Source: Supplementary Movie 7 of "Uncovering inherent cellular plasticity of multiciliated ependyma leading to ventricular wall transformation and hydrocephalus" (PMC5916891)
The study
The authors study multiciliated ependymal cells, the glial cells lining the brain ventricles, asking how stable their differentiated state is and whether they can produce other cell types. They use tamoxifen-inducible Cre lines with a tdTomato reporter to mark cells and follow them and their descendants.

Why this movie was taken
It tests a widely used driver, FOXJ1-CreERt2, a transgene with a 1 kb human FOXJ1 promoter. FOXJ1-CreERt2; R26R-tdT mice received tamoxifen at P7 and tissue was live-imaged at P21. The legend describes a lateral ventricular wall wholemount, at its rostral-dorsal portion and the boundary with the rostral migratory stream; the main text mentions acute slices. The single greyscale panel shows tdTomato (white), which marks cells that underwent Cre recombination and their progeny. The imaged region includes the ependymal surface and tissue beneath it. One image every 5 min, 24 frames; the stated total is about 1.5 h, which does not exactly match. No clock or scale bar.

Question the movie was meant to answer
Which kinds of cells carry tdTomato with this driver, and how do they behave over time?

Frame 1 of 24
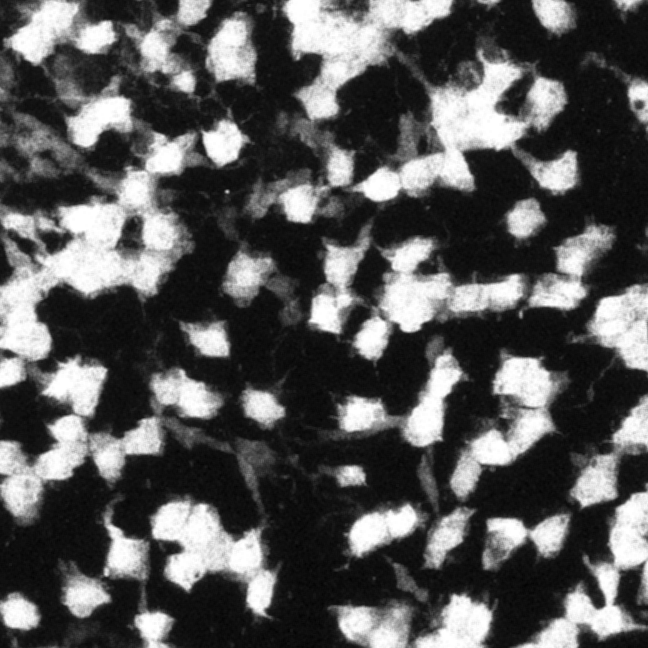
The lateral ventricle is lined by ependymal cells, a one-cell-thick epithelium whose tufts of motile cilia push cerebrospinal fluid along the wall. Just beneath lies the subventricular zone, where stem cells (B1 astrocytes) yield dividing progenitors and then neuroblasts, which migrate in chains along the rostral migratory stream to the olfactory bulb. FOXJ1 drives the motile-cilia programme, so this driver should mark mainly ependymal cells. Recombination is permanent and inherited, however, so after 14 days tdTomato also reports any descendants, as well as any other cell type in which the transgene was active.

At the start, most labelled cells look ependymal: compact, polygonal, strongly tdTomato-filled bodies, packed side by side in patches, some with short spiky edges. The dark gaps between them are probably occupied largely by unrecombined cells, making the label a mosaic. A second population is fainter and slender, with spindle-shaped bodies and tapering processes running between and apparently beneath the bright cells. These could be neuroblasts, but astrocytes or stem-cell processes are also possible, and their dimness may reflect depth as much as reporter level. Movement should help separate them: ependymal cells should stay anchored to their neighbours, whereas neuroblasts should travel appreciably within 5-minute intervals.

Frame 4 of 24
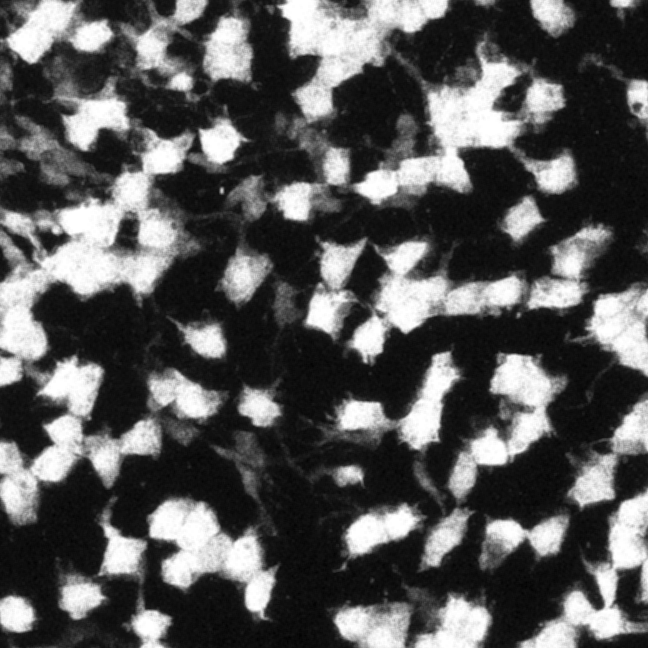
The two populations are separating by behaviour. Over about 15 minutes the ependymal-looking cells keep their neighbours and polygonal outlines, as expected of an epithelium held by junctions, while several fainter cells reshape and shift between them. Next to one bright central cell, a two-lobed faint body gathers into a single elongated one. Above it, another faint cell draws away from its bright neighbour by less than a cell width and ends with a pointed process on its far side. A faint tip above an elongated bright pair disappears, perhaps by slipping beneath them or out of focus. At the tissue edge, the faint, parallel, tightly packed cells also rearrange, resembling a chain.

This favours neuroblasts, which elsewhere move by extending a leading process and then pulling the nucleus forward in steps. If so, the driver's label is not confined to ependymal cells. Movement alone cannot show whether these cells descend from ependymal cells or from stem cells or progenitors that recombined directly.

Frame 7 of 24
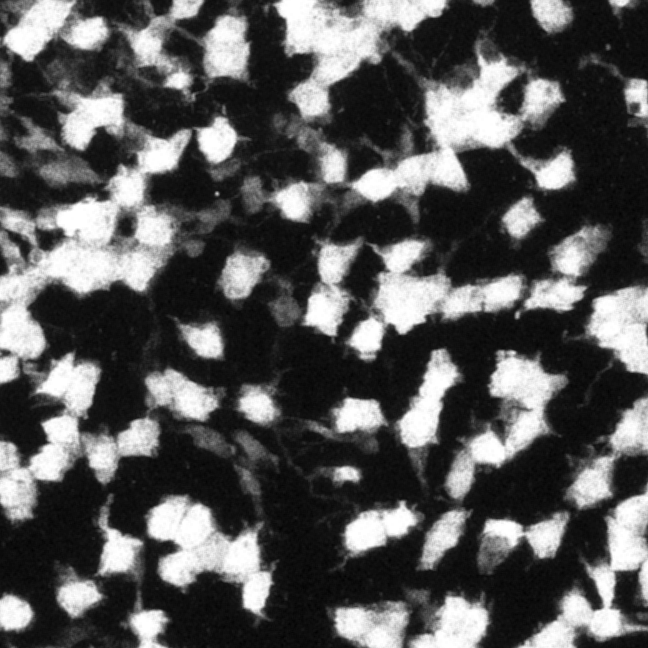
Faint cells are crawling through the tissue beneath an ependymal sheet that stays fixed over these 15 minutes, which strengthens the neuroblast reading. One curves around the lower border of a round ependymal cell, slides along it and shortens. Another protrudes increasingly from under a bright cell near the lower patches, probably in the subventricular zone below, and a rounded tip emerges from beneath the edge of the large ependymal patch.

The faint cell that had drawn away from its bright neighbour becomes two-lobed, then resolves into two bodies, one staying close by and one stretching toward the large patch. It was therefore more likely two overlapping cells than the single cell I described earlier; no rounding or cleavage supports division. Farther down, a stretched faint cell gathers into a rounded soma at one end, as expected when the nucleus advances, but its other end brightens into a slender forked body instead of emptying, so a second cell probably lies along the same track.

These cells head different ways, so they look like individual explorers rather than one aligned stream; in other slices about a third of motile subventricular cells move in such local exploratory patterns (PMC2780296). Their lineage remains open.

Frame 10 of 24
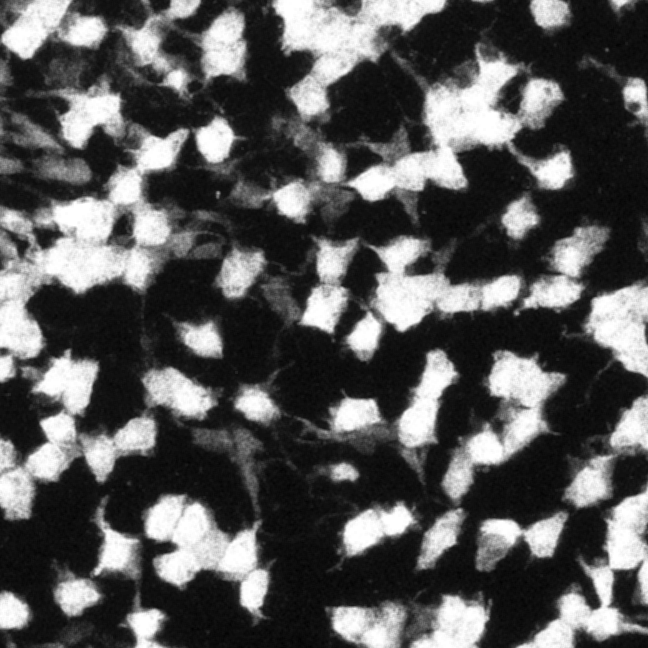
The faint cells keep cycling between compact and stretched shapes. The compact cell that had crept past the round ependymal cell lengthens again and shows slender processes reaching toward its neighbours, as expected if it is probing before its soma next advances. Beside the upper ependymal patch, a small rounded tip enlarges into a cell body over 5 minutes, flattens, then lies as an oval under a fine arching process. Part of it was probably hidden beneath the patch.

Lower down, a faint soma under one ependymal cell briefly separates as a small round body, then rejoins and reaches the next ependymal cell. The forked, brighter streak beside it persists, so this looks like two cells sharing a track more than one cell moving its contents forward. Two neighbouring spindles draw together into a T-shaped mass, more likely overlap or contact than fusion.

A faint cell in the upper tissue also becomes more angular and multipointed, so branched exploration, or another motile cell type, remains possible. The ependymal cells still hold their places, making passive tissue drift an unlikely cause of these movements.

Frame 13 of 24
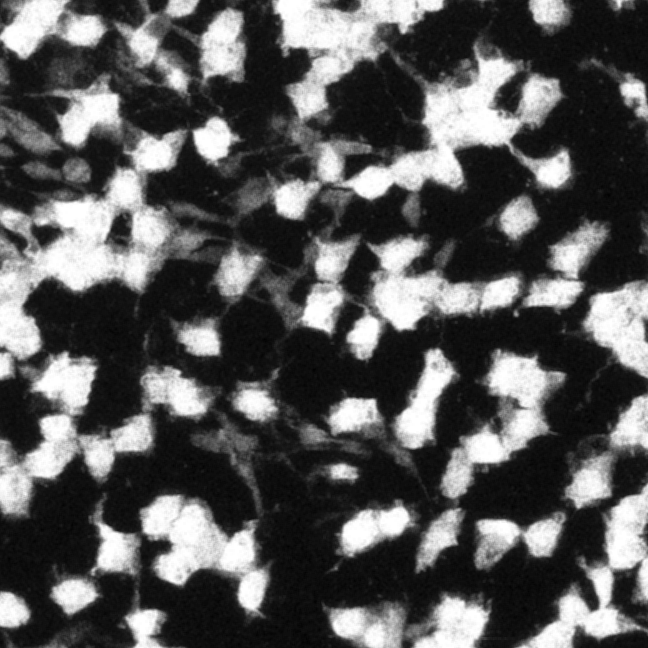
The motile cells seem to be steering by branching. The faint cell left of the central ependymal pair starts as a simple oblong body, sends an arm toward the upper ependymal cell, becomes Y-shaped, then grows multipointed while its soma barely moves. Migrating cortical interneurons elsewhere remodel leading-process branches before the cell body moves in the selected direction (PMC7642122), and neuroblasts keep their leading process active while the soma pauses (PMC7838331), so this cell is probably choosing a direction, although an overlapping neighbour could supply part of the outline.

The angular upper cell does the opposite, drawing out into a slender streak alongside an ependymal cell, so its multipointed shape was temporary and argues less for a separate cell type. Below the ependymal row, a tapered body separates into a small oval, as if it is slipping out from underneath.

In the chain-like group, one elongated body resolves into a slender spindle and a second cell that becomes smoothly round within 10 minutes and stays so. The two are probably overlapping cells that slid apart. No cleavage is visible, but the rounding itself could mean that this cell is entering mitosis, since progenitors that divide in this region pull in their processes first. The ependymal cells remain anchored.

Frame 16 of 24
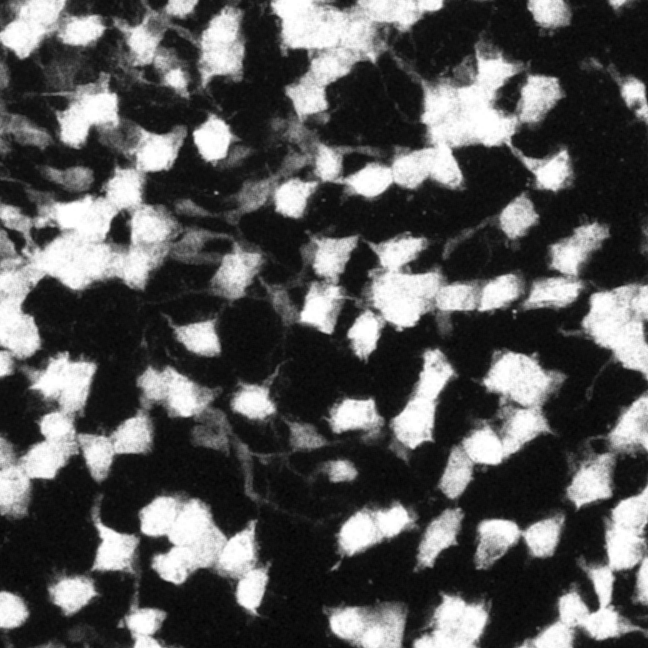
The motile cells are reshaping their exploratory branches while their somas mostly wait. The multipointed cell left of the central ependymal pair narrows to a spindle tipped by a fine process; its arm toward the upper ependymal cell thins, thickens and thins again, and a faint strand still bridges the gap at the end. Its branch choice is therefore not settled, and its soma has hardly advanced.

The lower T-shaped mass resolves into a rounded body and a stretched cell whose thin process now bends and reaches toward the next ependymal group, which favours overlap or contact, not fusion. In the chain-like group, the round cell keeps its circular outline for the whole 15 minutes while the spindle beside it comes to press against it. A motile cell that has stopped and stayed round this long may be in mitosis, though it has not cleaved.

The small oval below the ependymal row vanishes by 10 minutes, so rather than continuing outward, it probably slid back beneath or left focus. Nearby, a short body stretches into an arc reaching a round ependymal cell, while a new tip shows under the lower row in the last image. The ependymal cells stay fixed, so this traffic probably passes beneath them.

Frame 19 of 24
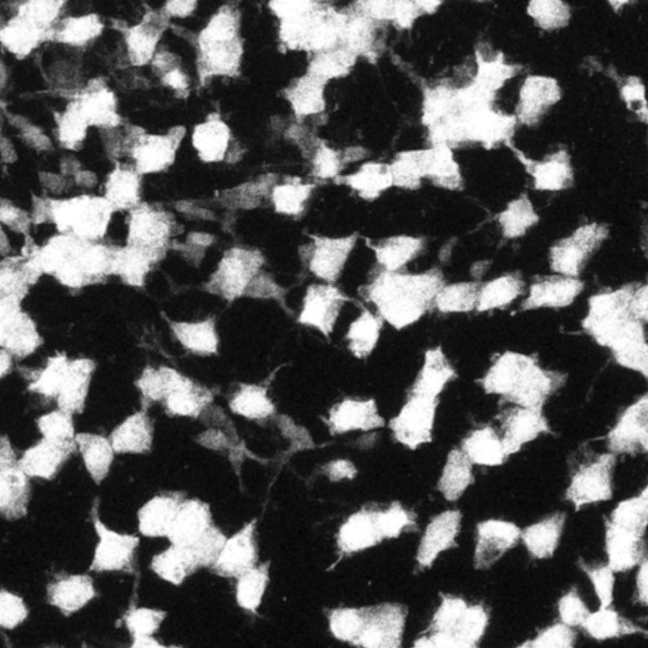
A cell of the chain-like group has probably divided. It stays round until the 85-minute image, at least 30 minutes in all, and 5 minutes later two smaller rounded bodies sit side by side in its place, each with roughly half to two thirds of its profile area, about what an equal split in volume would give. The third body of the cluster is the spindle that already lay against it. Neuroblasts are known to divide while migrating (PMC8583928), and an amplifying progenitor would fit equally well. Two overlapping cells moving apart remain possible, because neither chromosomes nor the cleavage furrow can be seen at this interval.

Elsewhere, branching now gives way to a real advance of a soma. The cell left of the central ependymal pair broadens, and its soma shifts over about 15 minutes until it lies against the ependymal cell beside it, leaving a thin process behind. It moved toward neither its fine lower tip nor its earlier arm.

In the lower group, an angular cell lengthens and sends a forked process, one arm reaching the lower ependymal cluster, while its stretched neighbour loses its long bent process. The arc beside the round ependymal cell thickens into a small soma at its far end, trailing only a fine thread. The ependymal cells stay anchored.

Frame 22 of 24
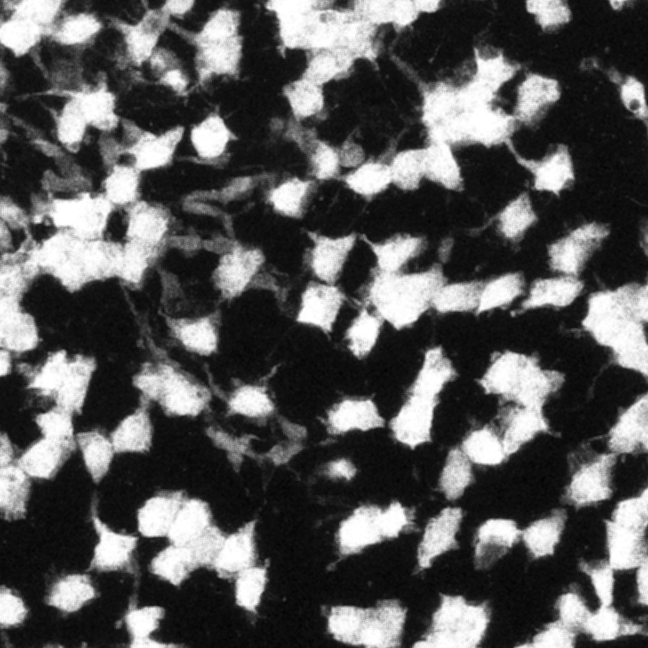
The motile cells cycle from compact to stretched again, now showing somas apparently following their own processes. A small soma lying beyond the lower group, joined to it by a thin thread, stretches along that thread within 5 minutes and lies compact against the group by 15. Near the round ependymal cell, another small soma on a thread crosses from the ependymal row to that cell within 5 minutes, then disappears, probably beneath it. In both, the thread was probably the leading process and the nucleus followed it, though simple retraction of an overshot arm would look similar. The lower group's fine arms toward the ependymal cluster largely disappear meanwhile.

Beside the large ependymal patch, a compact body draws out into a slender streak reaching the next ependymal cell. A long thin process also appears below the patch, by growth or by rising into focus.

In the chain-like group, the two rounded bodies lose their round outline within 5 minutes and form one broad mass with the neighbouring spindle, which then shows separate lobes again. Daughter cells that flatten, extend and overlap after mitosis would look like this, so the merger does not argue against division, although individual outlines can no longer be followed. The ependymal sheet stays anchored, so its labelled cells behave unlike this moving population.

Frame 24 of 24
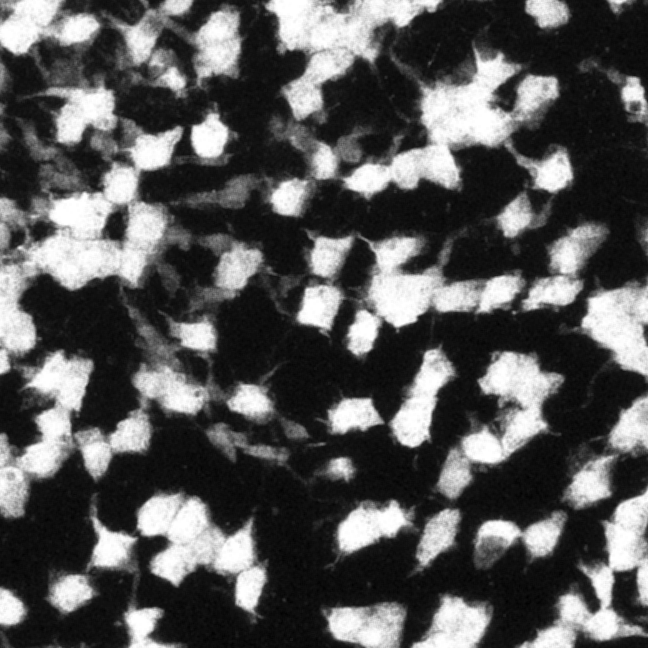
Several motile cells switch from exploring to moving. The forked cell beneath the upper ependymal patch first thickens into a triangular body, then drops its downward branch and becomes a single spindle with a tapered tail, all within 10 minutes. Below the large patch, the thin process noted earlier was probably a leading process: a soma emerges from beside the lower ependymal pair and thickens along it, toward the patch. Another faint soma shrinks on one side of an ependymal cell; a fine process appears on the other side, then a soma fills that spot, as if the cell crossed underneath, though two cells remain possible. The slender streak I described as one stretched body breaks into two pieces, so it may have been two cells.

The ependymal cells stay anchored to the end. This FOXJ1 driver therefore labels both stationary ependymal cells and motile, neuroblast-like cells. With this driver alone, a labelled neuroblast cannot be assumed to come from an ependymal cell; direct recombination in stem cells or progenitors could also explain it.

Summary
The ventricular wall here holds two labelled populations. Ependymal-looking cells, bright with tdTomato and polygonal, form mosaic patches and keep their neighbours from 0 to about 115 min by frame count (stated total about 1.5 h), apart from a slow, slightly uneven tissue drift of under half a cell width. Known junctional anchorage explains this stability. Fainter, slender cells move among and probably beneath them, stretching, branching and compacting within 5-15 min. By 30 min individual cells are crawling in different directions. Around 60 min one cell beside the central ependymal pair becomes multipointed; by 75 min it has narrowed, and by 90 min its soma has shifted against its neighbour. From about 90 min, some somas appear to follow their own thin processes, one of them below the large patch near the end. These cycles resemble the leading-process extension and nuclear advance known in neuroblasts. At the tissue edge, crowded cells resemble a chain. One of them becomes smoothly round at about 55 min, stays round until 85 min, and is replaced at 90 min by two smaller rounded bodies that then spread: a probable division. Cells passing in and out of focus make some individual identities uncertain.

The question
The movie answers partly. It clearly shows that FOXJ1-CreERt2 tissue contains at least two tdTomato-positive behaviours: stationary ependymal-looking cells and motile cells. Frames 1, 7, 13, 19 and 24 show the anchored patches persisting while faint cells among them change shape and place; frames 4-10 and 16-24 show the movement best, and frames 12-19 the probable division. Morphology and motility favour neuroblasts, and in other slices subventricular stem cells and progenitors stayed still while neuroblasts moved (PMC2780296), but no marker confirms that or the ependymal identity. The movie also cannot show where the motile cells came from. Fourteen days after tamoxifen, they could descend from recombined stem cells or progenitors, have recombined themselves, or derive from ependymal cells. Transgenic lines using this human promoter are reported to express far more outside the ependymal layer than a Foxj1 knock-in, although even the knock-in gave some labelled olfactory bulb neurons when induced between P0 and P21 (PMC5789075). This driver alone therefore cannot prove ependymal neurogenesis.

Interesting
First, the cell that probably divides belongs to the faint population, not the ependymal sheet. A dividing labelled cell in the chain would mean that the marked lineage was still being amplified two weeks after tamoxifen. I am fairly, not fully, sure. A nuclear or chromatin reporter imaged every minute, with DCX, Ki67 and Mash1 staining afterwards, would settle both the division and the cell type.

Second, the motile cells remain consistently dimmer than ependymal cells. They may hold less reporter protein because of recent birth, dilution by division or lower reporter expression, or may simply lie deeper. The difference is clear, its cause uncertain. Depth-corrected z-stacks with DCX staining and a short EdU pulse-chase would help.

Third, neighbouring motile cells explore in different directions, with much branching and little net travel, although the rostral migratory stream is nearby. About a third of motile subventricular cells do this in other slices (PMC2780296), so it may be a normal mode before joining chains, though cutting the tissue may also disrupt guidance. I am moderately sure of the behaviour. Three-dimensional tracking in intact wholemounts and slices, with Slit or other guidance signals perturbed, could test this.

Fourth, a few bright, stationary cells carry long, persistent processes, including one in the lower left patch with processes on opposite sides throughout. These could be astrocytes, B1 cells or specialised ependymal cells, perhaps a stem-cell source of labelled neuroblasts. Identity is a guess. GFAP, S100β and cilia staining after imaging, and clonal labelling examined days after tamoxifen, would test it.

